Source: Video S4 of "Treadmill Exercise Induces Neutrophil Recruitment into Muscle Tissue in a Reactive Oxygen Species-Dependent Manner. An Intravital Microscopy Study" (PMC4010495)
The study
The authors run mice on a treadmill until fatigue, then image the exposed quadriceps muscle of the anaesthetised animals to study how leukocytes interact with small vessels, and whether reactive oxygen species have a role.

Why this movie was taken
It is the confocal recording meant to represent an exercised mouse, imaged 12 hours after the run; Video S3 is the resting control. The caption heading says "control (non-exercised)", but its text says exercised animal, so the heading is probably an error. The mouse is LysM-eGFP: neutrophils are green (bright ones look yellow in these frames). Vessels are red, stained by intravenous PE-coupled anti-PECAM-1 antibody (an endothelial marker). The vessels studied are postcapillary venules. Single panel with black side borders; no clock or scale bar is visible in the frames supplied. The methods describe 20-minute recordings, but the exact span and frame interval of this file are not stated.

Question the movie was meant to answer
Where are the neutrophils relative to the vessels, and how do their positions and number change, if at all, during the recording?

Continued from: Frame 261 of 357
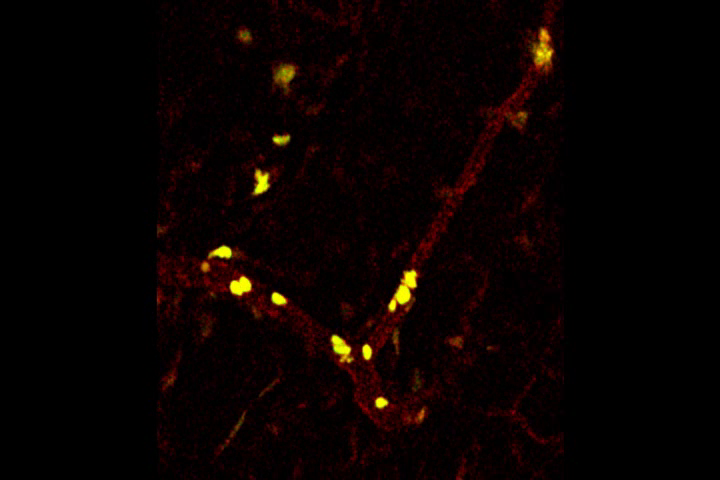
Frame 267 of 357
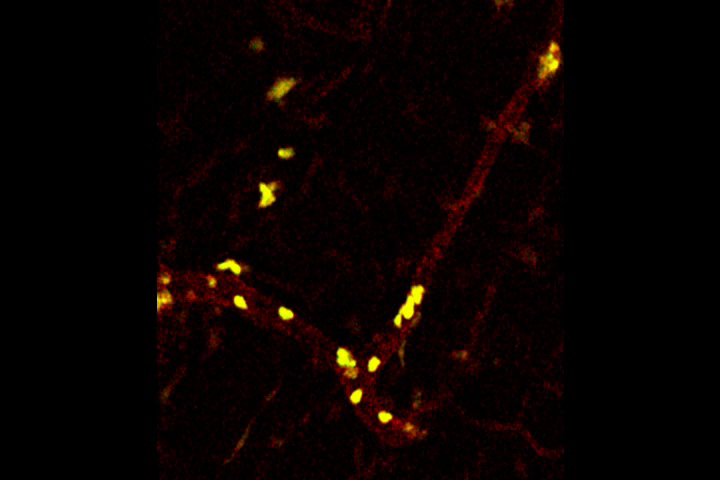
Neutrophils keep passing through without adding to the firmly held population. In the touching pair near the left-hand junction, one cell breaks away, draws up to the dim neighbour and then leaves that spot, while a cell remains at the pair's site. This fits brief selectin-dependent capture followed by rolling. One of the cells now at the field edge could be the released one, but tissue shift exposed cells there first.

Another neutrophil enters at the far end, pauses just upstream of the cell held there, then overtakes it in one quick step and slows short of the right-hand branch mouth. An exchange of identities is possible, but the held cell's spacing suggests the newcomer travelled.

The mouth cluster, the cell just upstream of it and the cell short of the junction hold, consistent with integrin anchorage. The branch file persists, its narrowing partly scan distortion. The double cell stretches and bends along the outer face of the upper wall, still crawling close to the vessel it left.

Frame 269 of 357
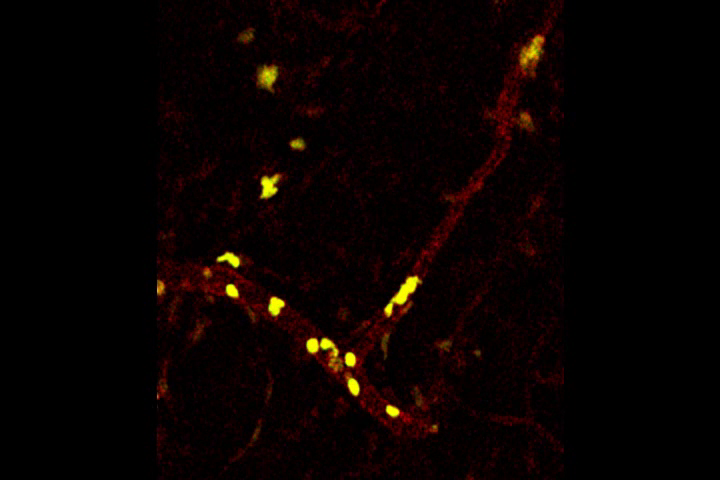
The branch-mouth cluster loosens, so adhesion there now looks less uniformly firm than I had judged. Its large bright body in the last frame is replaced by a round neutrophil slightly ahead, in the inferred flow direction, and a second one drawn out into a bent tail that still reaches the dim cell. One member has probably slipped free while the others stay held. The tail fits a cell stretched by an attached rear, although a roller stopping briefly could also explain the round cell.

Nearer the left-hand junction, the adherent cell becomes lobed, as if another roller has paused against it, as others have before.

The neutrophil that slowed short of the branch mouth stays nearby, and the far-end cell, the cell just upstream of the cluster and the branch cells remain; their altered spacing is mostly scan distortion. The double cell keeps its place on the outer face of the upper wall. Cells missing at the field edge were probably shifted out of view.

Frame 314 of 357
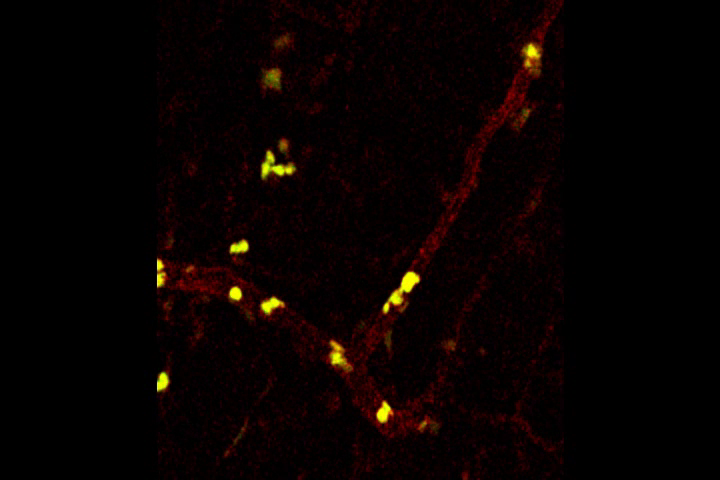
A long-held neutrophil finally lets go at the right-hand branch mouth, so arrest there is reversible too. The cell just upstream of the mouth cluster first gathers rollers into a tight clump; then it and the cell behind it both leave, while the bent cluster cell, still in focus, stays. Two round cells appear beside the adherent cell short of the left-hand junction, probably these two on their way downstream. That adherent cell and the far-end cell hold, the latter gaining a partner. A cell high in the branch comes and goes quickly, presumably rolling down to join the file or the mouth, and the file then loosens into distinct cells.

The double cell now lets go of the venule's outer face. It rounds up, turns away from the wall and leaves an unlabelled gap about one cell wide, moving away even relative to the adherent cell. It had stayed against the outer wall for about five minutes after crossing, if the file spans 20 minutes, so detachment is much slower here than the crossing. Above it, the Y-shaped pair of extravascular neutrophils elongates, then branches again into several lobes, perhaps touching a dim neighbour.

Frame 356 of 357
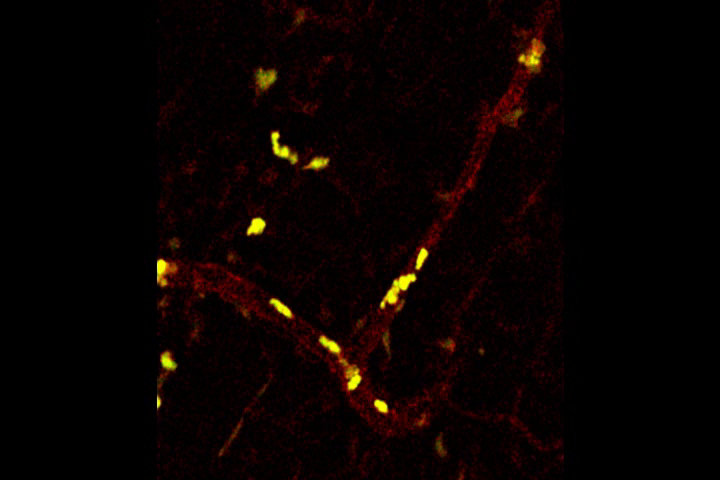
Neutrophils already outside the venule now clearly migrate, while those on its wall keep turning over. The double cell stretches, then crawls further from the upper wall, its broad front leading a narrow tail, until roughly two cell widths of unlabelled tissue separate it from the vessel. Its distance from the adherent wall cell grows steadily over about 140 seconds if the file spans 20 minutes, so interstitial migration follows its passage through the wall. The extravascular Y separates into its two cells, one drawing away with a trailing tail.

In the right-hand branch, the uppermost cell lengthens and slowly leaves the file, against the inferred flow. This favours integrin-dependent crawling inside the vessel over rolling.

The adherent cell short of the left-hand junction loses its round companion and lies elongated along the wall; the bent cell at the branch mouth and the far-end cell also hold. A bright cell appears late at the branch mouth, its arrest untested. Capture and release thus continue to the end, without a sustained build-up on this wall.

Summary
Twelve hours after exhaustive running, neutrophils are continually delivered to this muscle venule; far fewer stay than pass, but at least one crosses the wall and two more draw off it. Times assume the file spans 20 minutes. At the start, about ten bright cells line the vessels. Round cells arrive in bursts and move stop-start toward the left-hand junction, as expected of selectin-mediated rolling. One roller holds for about 80 seconds as early as frames 23-47, and others settle from about 6 minutes (frame 104), consistent with integrin-mediated arrest. Arrest is reversible: the upstream cell leaves by about 11 minutes (frame 195), and a cell held at the branch mouth leaves at about 17 (frames 302-314). Two neutrophils pull off the wall at the junction corner, at about 2-3 and 4-6 minutes (frames 31-51 and 79-104). The double cell then passes through the upper wall in about a minute (frames 183-201), stays against its outer face for about five, and crawls into the tissue (frames 300-356). Capture, release, emigration and interstitial migration all proceed together, with turnover on the wall more evident than accumulation.

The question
The movie largely answers it. Most bright neutrophils lie in or against the labelled venule and its right-hand branch, and several lie outside. Positions change by rolling, arrest, release, slow crawling and emigration. Adherent cells rise transiently around frame 241, but frame 356 shows a number similar to frame 1, spread further upstream. Three neutrophils move from the wall into tissue; only the double cell shows an hourglass crossing, and the junction itself is not resolved. Most images are repeated in the file, leaving about 180 distinct ones some 7 seconds apart, so fast rollers cannot always be identified. Tissue drift and focal shifts make net counts unreliable. In the resting control movie round cells also stream past, but most of the bright signal moves on within about a minute; its dimmer display makes this a rough comparison. Other work found more rolling and adhesion in quadriceps vessels 12 hours after intense running, and an inhibited response in trained mice lacking NADPH-oxidase ROS (PMC7891665). One pair of movies cannot show what exercise or reactive oxygen species contribute.

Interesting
1. Rollers repeatedly slow beside adherent cells, especially at the branch mouth. Held neutrophils may narrow the lumen or offer tethers, or disturbed flow and endothelial selectin may favour that site. The pausing is fairly certain, the cause is not. Tracer beads would map flow; PSGL-1 or L-selectin blockade would test tethering.

2. Cells held for minutes detach while neighbours stay. Integrin activation may decay, or stay partial without enough chemokine. I am moderately confident, since exchanges of identity are possible. Faster imaging of sparsely labelled cells, with LFA-1 or Mac-1 blockade, would test it.

3. The double cell crosses quickly but lingers against the outer wall, and two others leave from one junction corner. In inflamed cremaster venules, neutrophils crawl on pericytes beneath the endothelium before leaving through gaps between them (PMC6303217), so the pericyte layer may set the pace and place of exit. I am fairly sure of the crossing and delay, but not of the cause. Fast three-dimensional stacks with a luminal dye, pericyte and basement-membrane labels would test it. Inside the branch, the uppermost cell crawls against the inferred flow; Mac-1 supports intraluminal crawling in other venules (PMC3603207), and blocking it would test that here.

